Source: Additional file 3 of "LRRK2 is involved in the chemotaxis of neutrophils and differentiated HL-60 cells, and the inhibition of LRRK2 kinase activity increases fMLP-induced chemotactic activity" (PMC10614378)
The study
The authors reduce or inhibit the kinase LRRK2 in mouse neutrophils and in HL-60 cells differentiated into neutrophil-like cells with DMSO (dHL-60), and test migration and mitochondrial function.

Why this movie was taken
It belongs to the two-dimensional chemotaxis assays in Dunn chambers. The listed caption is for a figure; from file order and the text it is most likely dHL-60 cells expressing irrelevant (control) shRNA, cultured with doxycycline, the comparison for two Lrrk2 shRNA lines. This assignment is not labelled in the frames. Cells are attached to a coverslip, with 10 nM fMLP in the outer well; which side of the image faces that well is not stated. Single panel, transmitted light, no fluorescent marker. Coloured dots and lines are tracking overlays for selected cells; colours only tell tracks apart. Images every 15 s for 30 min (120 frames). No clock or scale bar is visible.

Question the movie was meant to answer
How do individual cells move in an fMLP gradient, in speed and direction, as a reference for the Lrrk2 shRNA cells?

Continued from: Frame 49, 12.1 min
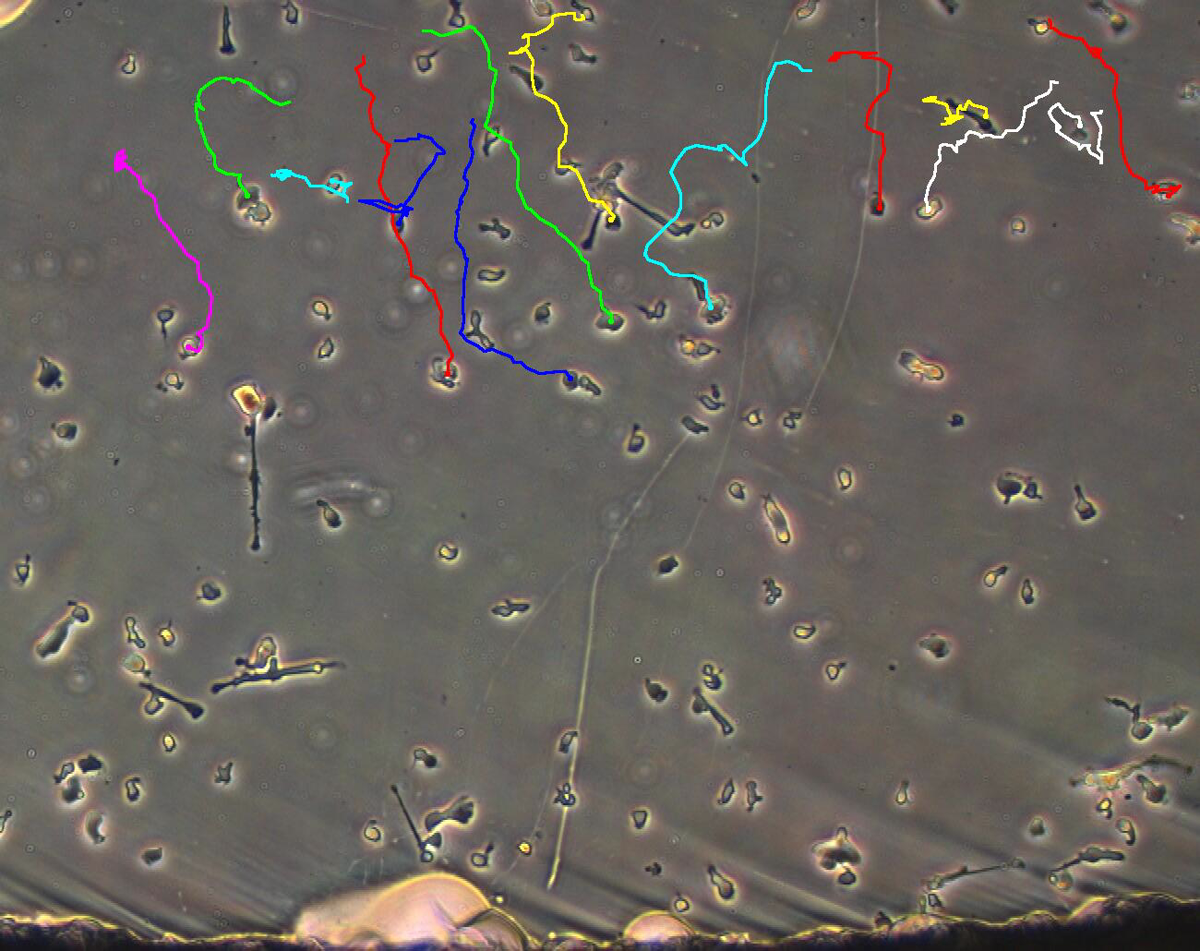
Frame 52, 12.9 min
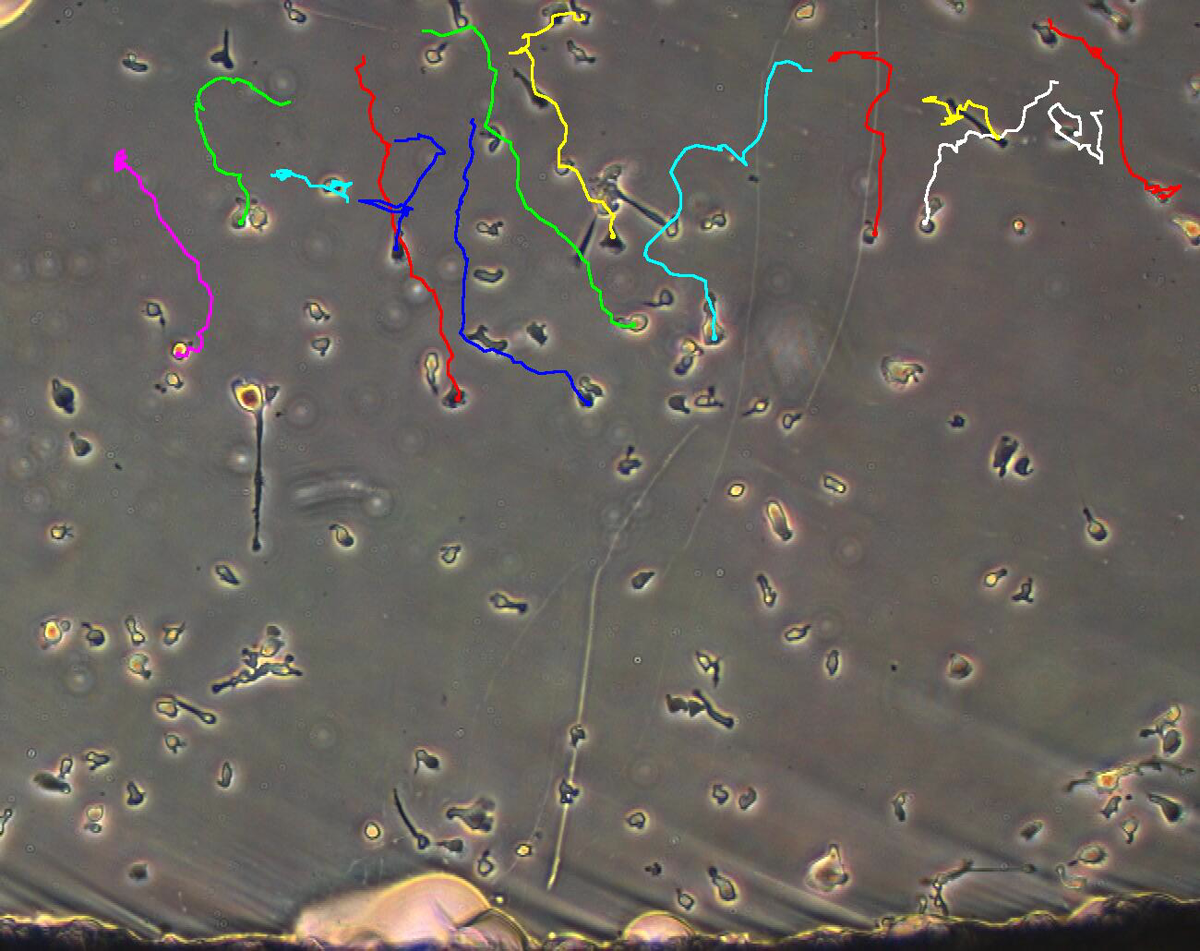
Edgeward polarity is holding and spreading to cells that had wandered. The zigzagging tracked cell now runs straight toward the dark chamber edge, and the long-distance tracked cell that had swung sideways keeps curving back that way. At least four others also gained ground. One advanced with its narrow tail following, so front protrusion and rear retraction were coupled. Re-steering of established fronts remains the likeliest explanation, though another persistent runner now turned sideways and a large untracked dark cell elongated and crawled steadily away from the edge.

Contraction dominates elsewhere. Within about 15 s, an elongated untracked cell collapsed into a bright, rounded body, probably through myosin II contraction as adhesion failed. A multi-armed cell or cluster more slowly drew in one long arm while its opposite tip held. In mid-field, a large bright cell replaced its elongated form with a broad, lobed margin, suggesting competing fronts. The large anchored cell made no real progress and still keeps its foot.

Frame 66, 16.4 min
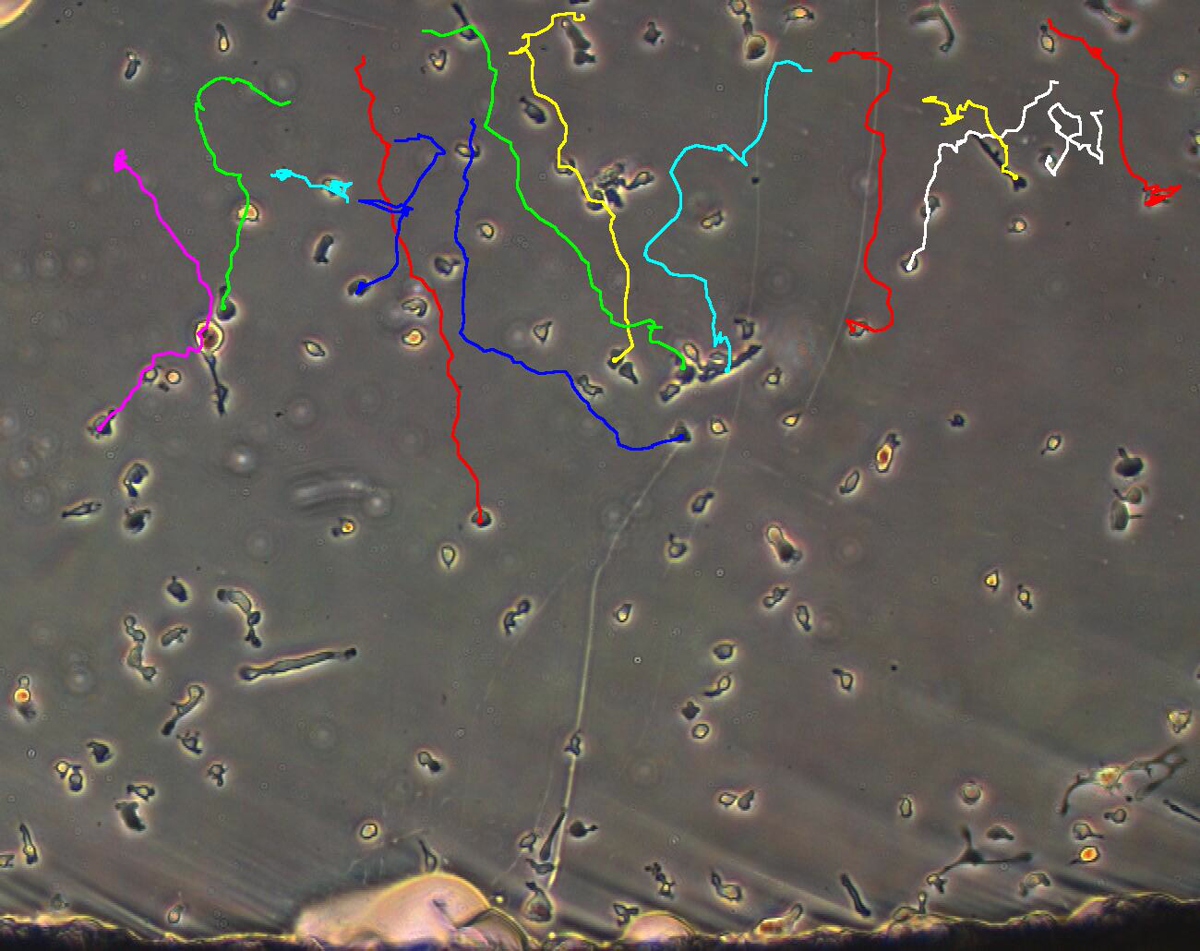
The edgeward bias now persists through crowding, and the large anchored cell finally frees its rear. Its foot held until about 14.1 min, began to slip by 14.6 min, then followed the body away from the dark chamber edge, as the process shortened to less than half its length by 16.4 min. Unlike the earlier 15-s release, this retraction took nearly 2 min, so adhesions probably yielded piecemeal under myosin II tension. The cell is therefore net motile against the majority, with its body leading; a tracked cell arrives beside it moving edgeward, which argues against flow.

Most motile tracked cells gained ground edgeward, two in nearly straight runs. Others were deflected: the long-distance runner went mainly sideways, and another hooked sideways late. Two tracked cells slowed as neighbours gathered around them, perhaps through contact.

On the edgeward side of the anchored cell, a multi-armed mass separated into at least two cells by 14.1 min, so it was a cluster. One then stretched into a long bar, its ends probably pulling apart.

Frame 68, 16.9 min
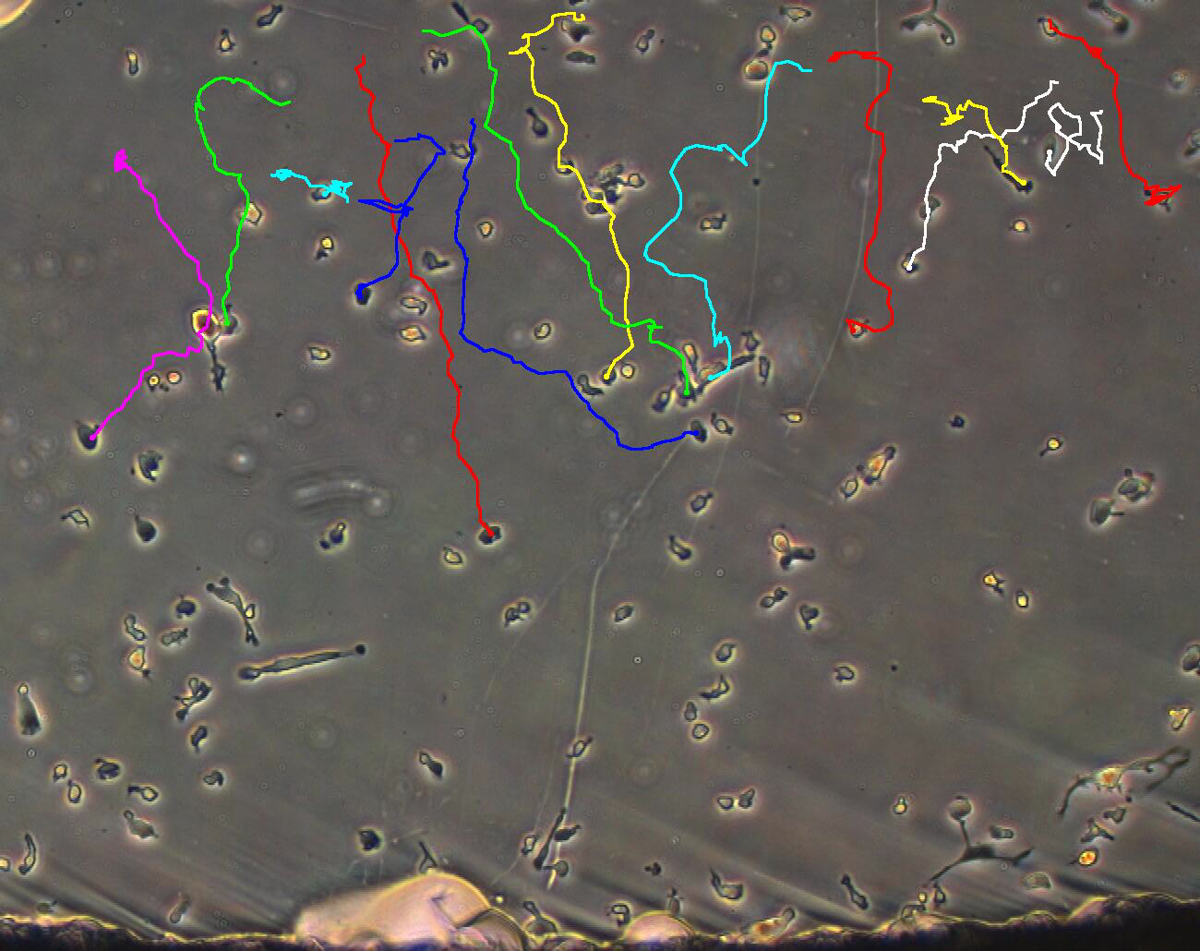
The edgeward bias persists over these 30 s, while individual cells switch quickly between contracted and spread states. A rounded, bright cell at the far left flattened within 15 s into a dark wedge, its broad front toward the dark chamber edge and a narrow knob behind. Actin-driven protrusion can thus rebuild a polarised shape in about one frame. A rounded cell nearer that edge also became dark and spread, mostly after 16.6 min. The reverse occurred nearby, where one elongated cell became compact and bright and another drew in its long end into several lobes, probably through myosin II contraction.

Several tracked cells advanced edgeward, but the long-distance runner and its neighbour in the crowd went mainly sideways, and some right-hand cells stalled.

The formerly anchored cell keeps retracting: its process tip slid toward the body, which edged farther from the chamber edge. The long bar lengthened slightly, mainly at one tip, with its other end nearly fixed, so its rear seems not to have released.

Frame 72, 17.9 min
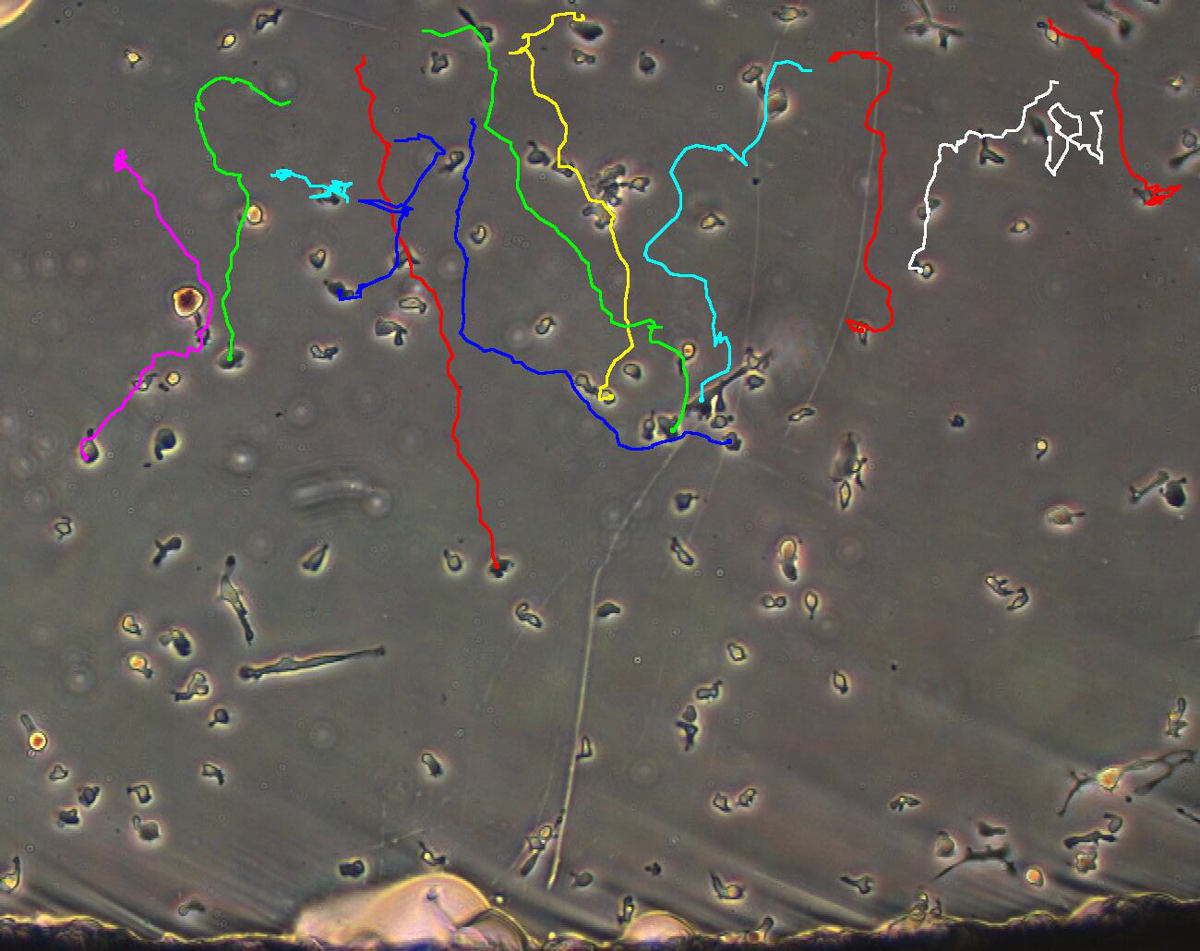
Edgeward chemotactic bias persists even in the crowd, where neighbours slow cells without stopping them. The two tracked cells beside the long-bodied neighbour and the one to their left all gained ground toward the dark chamber edge, as did the straight runner and a left-hand cell. The long-distance runner kept passing sideways, and a right-hand cell reversed slightly after turning. Its tracked neighbour apparently pulled in its edgeward end after 17.4 min and became a compact, forked cell, probably losing its front to contraction, and its track ends there.

Spreading and contraction still alternate. The far-left wedge rounded into a bright body with a short tail by 17.9 min, so its rebuilt front lasted about a minute. A large bright cell right of centre meanwhile flattened and darkened by about 17.4 min.

The formerly anchored cell rounded up and shifted farther from the edge, drawing in about half of its remaining process. About one cell length still trails behind the body, so its rear is free but not yet absorbed. The long bar lengthened again at one tip while its other end held, consistent with continued protrusion against an unreleased adhesion.

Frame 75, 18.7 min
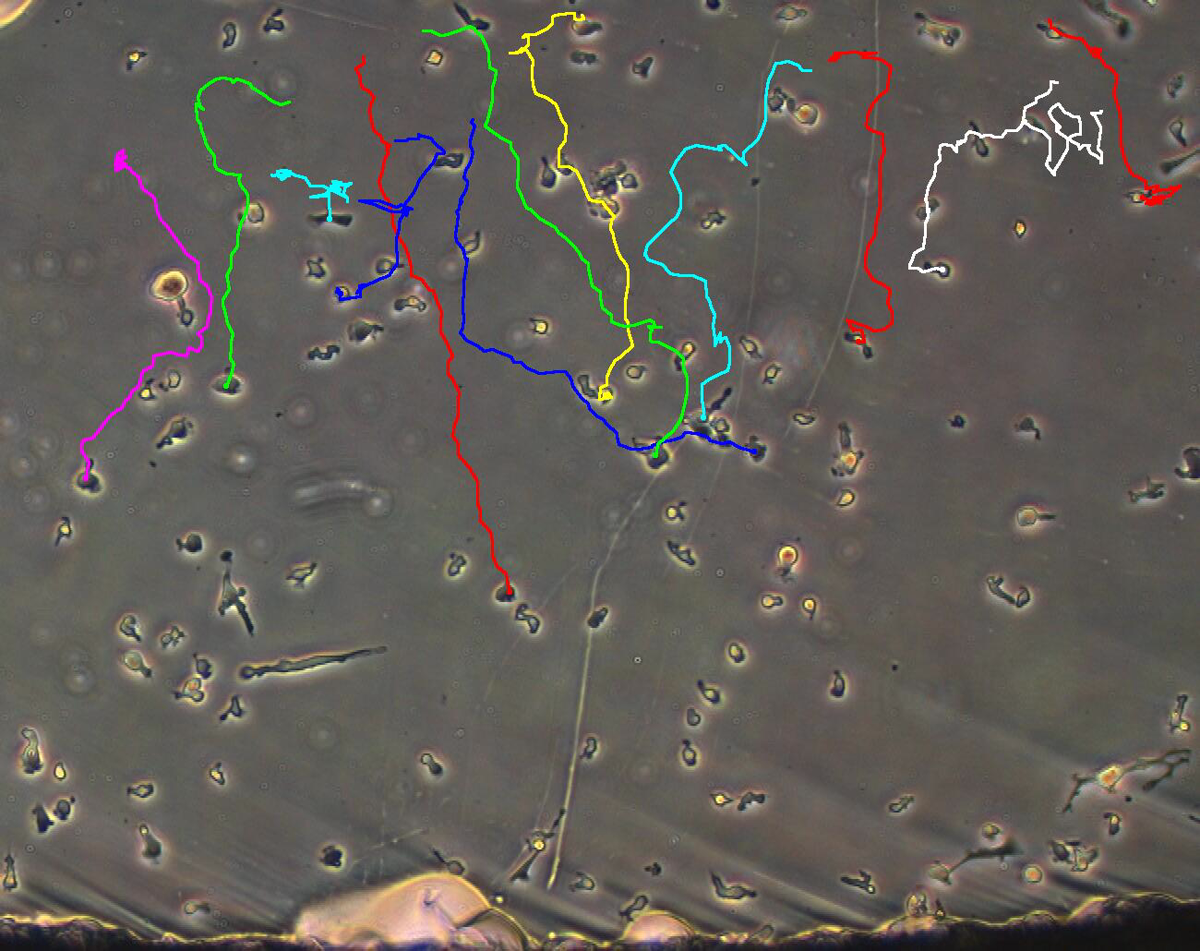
Edgeward polarity now recruits a cell that had barely progressed. The left-hand tracked cell that had mostly jittered near its start moves about a cell length toward the dark chamber edge and ends with a broad, dark margin set across its path. Probably receptor-biased Rac activity has at last stabilised one front. The straight runner, two left-hand cells and two in the crowd also gain ground edgeward. The long-distance runner stays sideways, a right-hand cell turns sideways too, and others stall.

Polarity elsewhere is being rebuilt. A dark left-hand cell became bright and compact by 18.2 min, then spread into an elongated shape pointing obliquely away from the edge. The far-left cell, rounded at 17.9 min, flattened again, mostly after 18.4 min.

The formerly anchored cell keeps moving away from the edge, trailing a thin, knobbed process that it has still not fully absorbed. The long bar has stopped lengthening, perhaps because rear adhesion and cortical tension now balance protrusion.

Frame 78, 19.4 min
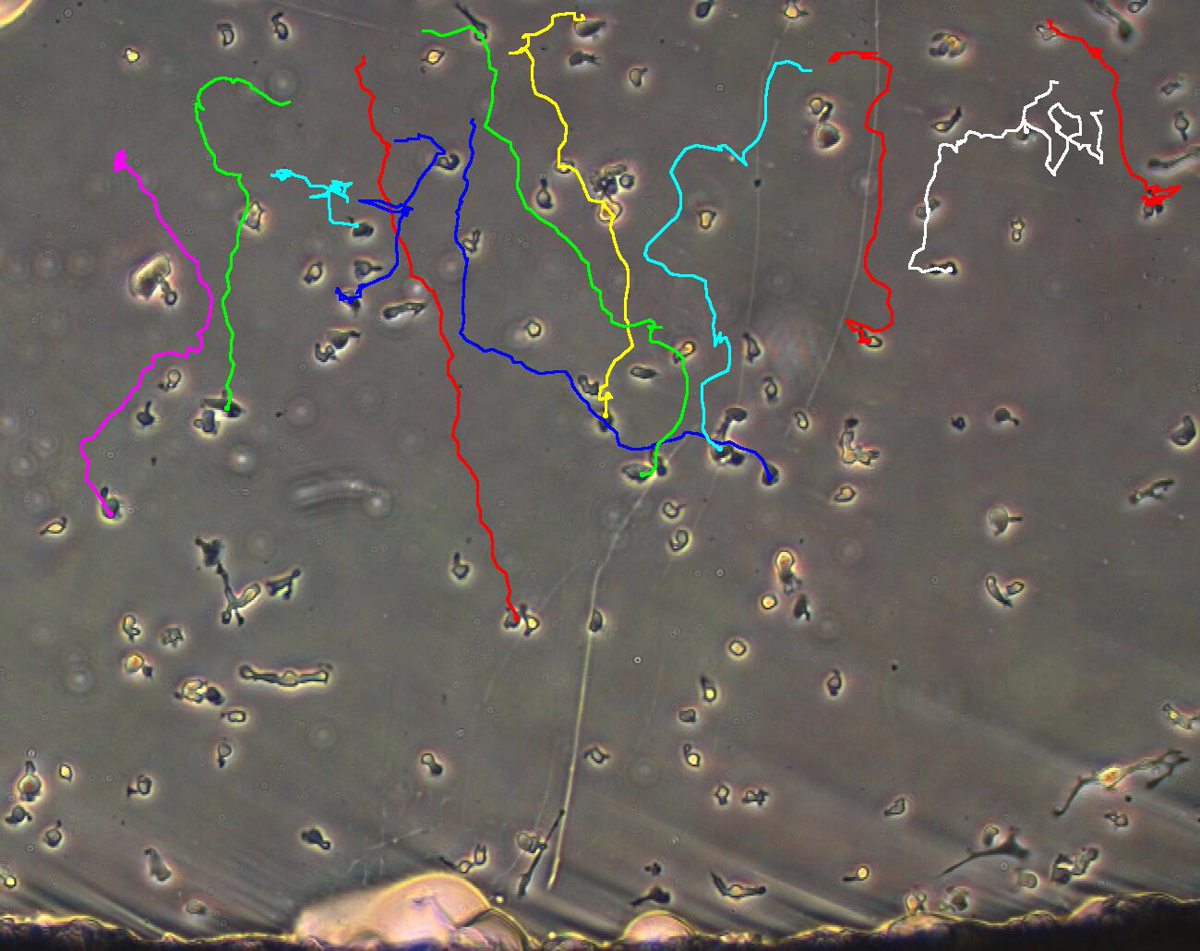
The long bar loses its balance of tension and collapses from one end. Its tapered tip withdraws about a third of the cell's length, most of it within the first 15 s and then more slowly, while the knobbed end holds. Such decelerating recoil suggests that adhesion failed at the tip, with myosin II and stretched cortex probably pulling in the slack. The tip blunts and brightens as cytoplasm gathers, so the better-anchored end has won, without net migration.

Edgeward bias remains strong. The long-distance runner, sideways for minutes, turns toward the dark chamber edge, and the straight runner, two left-hand cells and others in the crowd also advance, consistent with re-steered fronts. Several right-hand cells barely progress. The newly recruited left-hand cell swings sideways, so its new front is only loosely biased.

The formerly anchored cell draws its knob closer as its body moves obliquely away from the edge. Nearby, a branched cell or pair shortens one arm while broadening another, probably competing protrusions.

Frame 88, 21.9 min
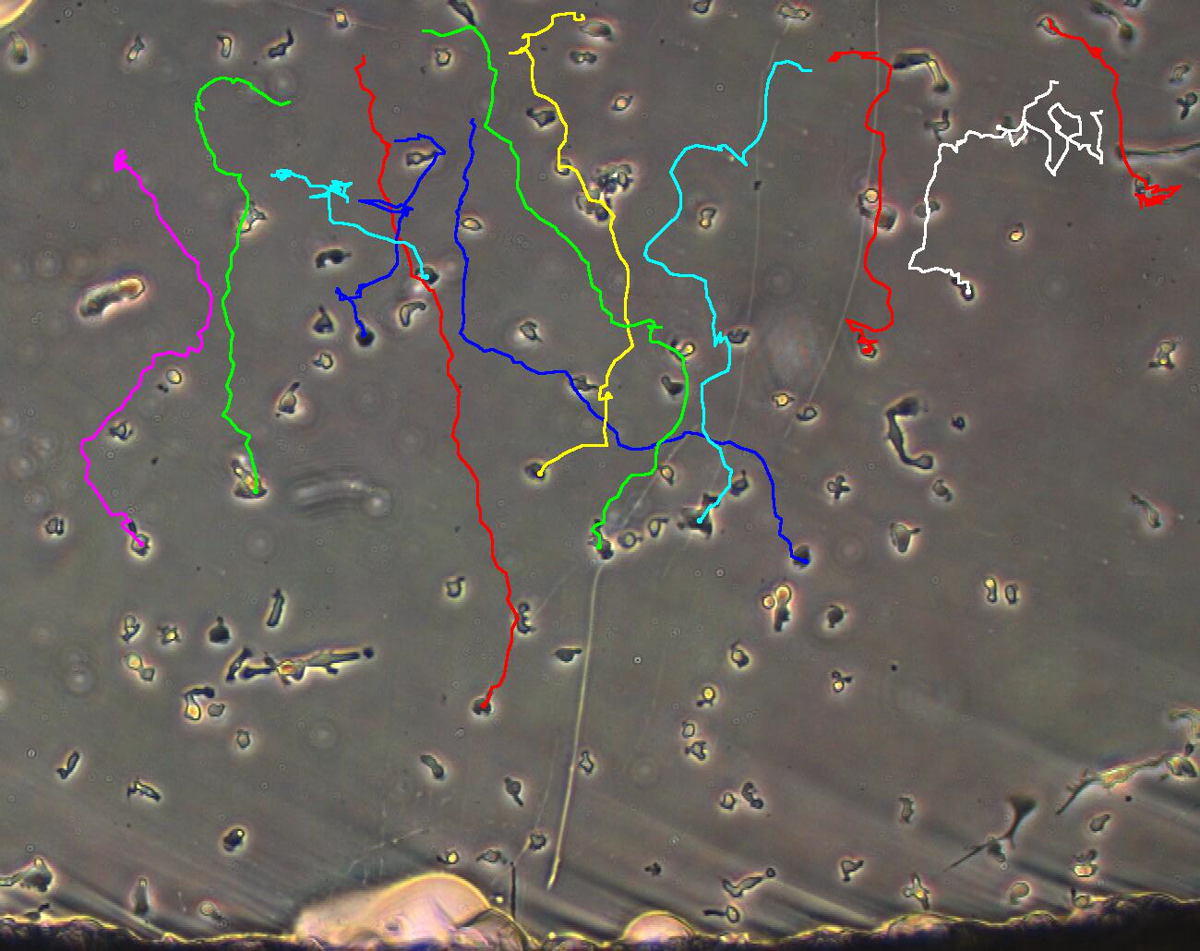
The edgeward bias now carries cells out of the crowd, while gradient steering still leaves room for individual detours. The long-distance runner heads strongly toward the dark chamber edge, as do the straight runner, two crowd neighbours and three left-hand cells. A fourth crowd cell turned sharply sideways at about 20.2 min. The newly recruited left-hand cell went sideways, then obliquely edgeward, so its swing was not a lasting loss of bias. Two right-hand cells still stall, perhaps lacking a stable front.

A forked, untracked cell to the right of the crowd reworked several arms into a long, bent body with two broad ends, mostly between 20.2 and 21.2 min. The fronts probably compete, with neither end winning.

The long bar re-extends its collapsed tip, regaining about 40% in length while the knobbed end stays put, so protrusion restarts without rear release. Its branched neighbour moved onto it by about 20.7 min; the two look merged, but I read this as overlap. The formerly anchored cell has absorbed its knob and crawls sideways as a compact, elongated body, showing that its tail release was finally effective.

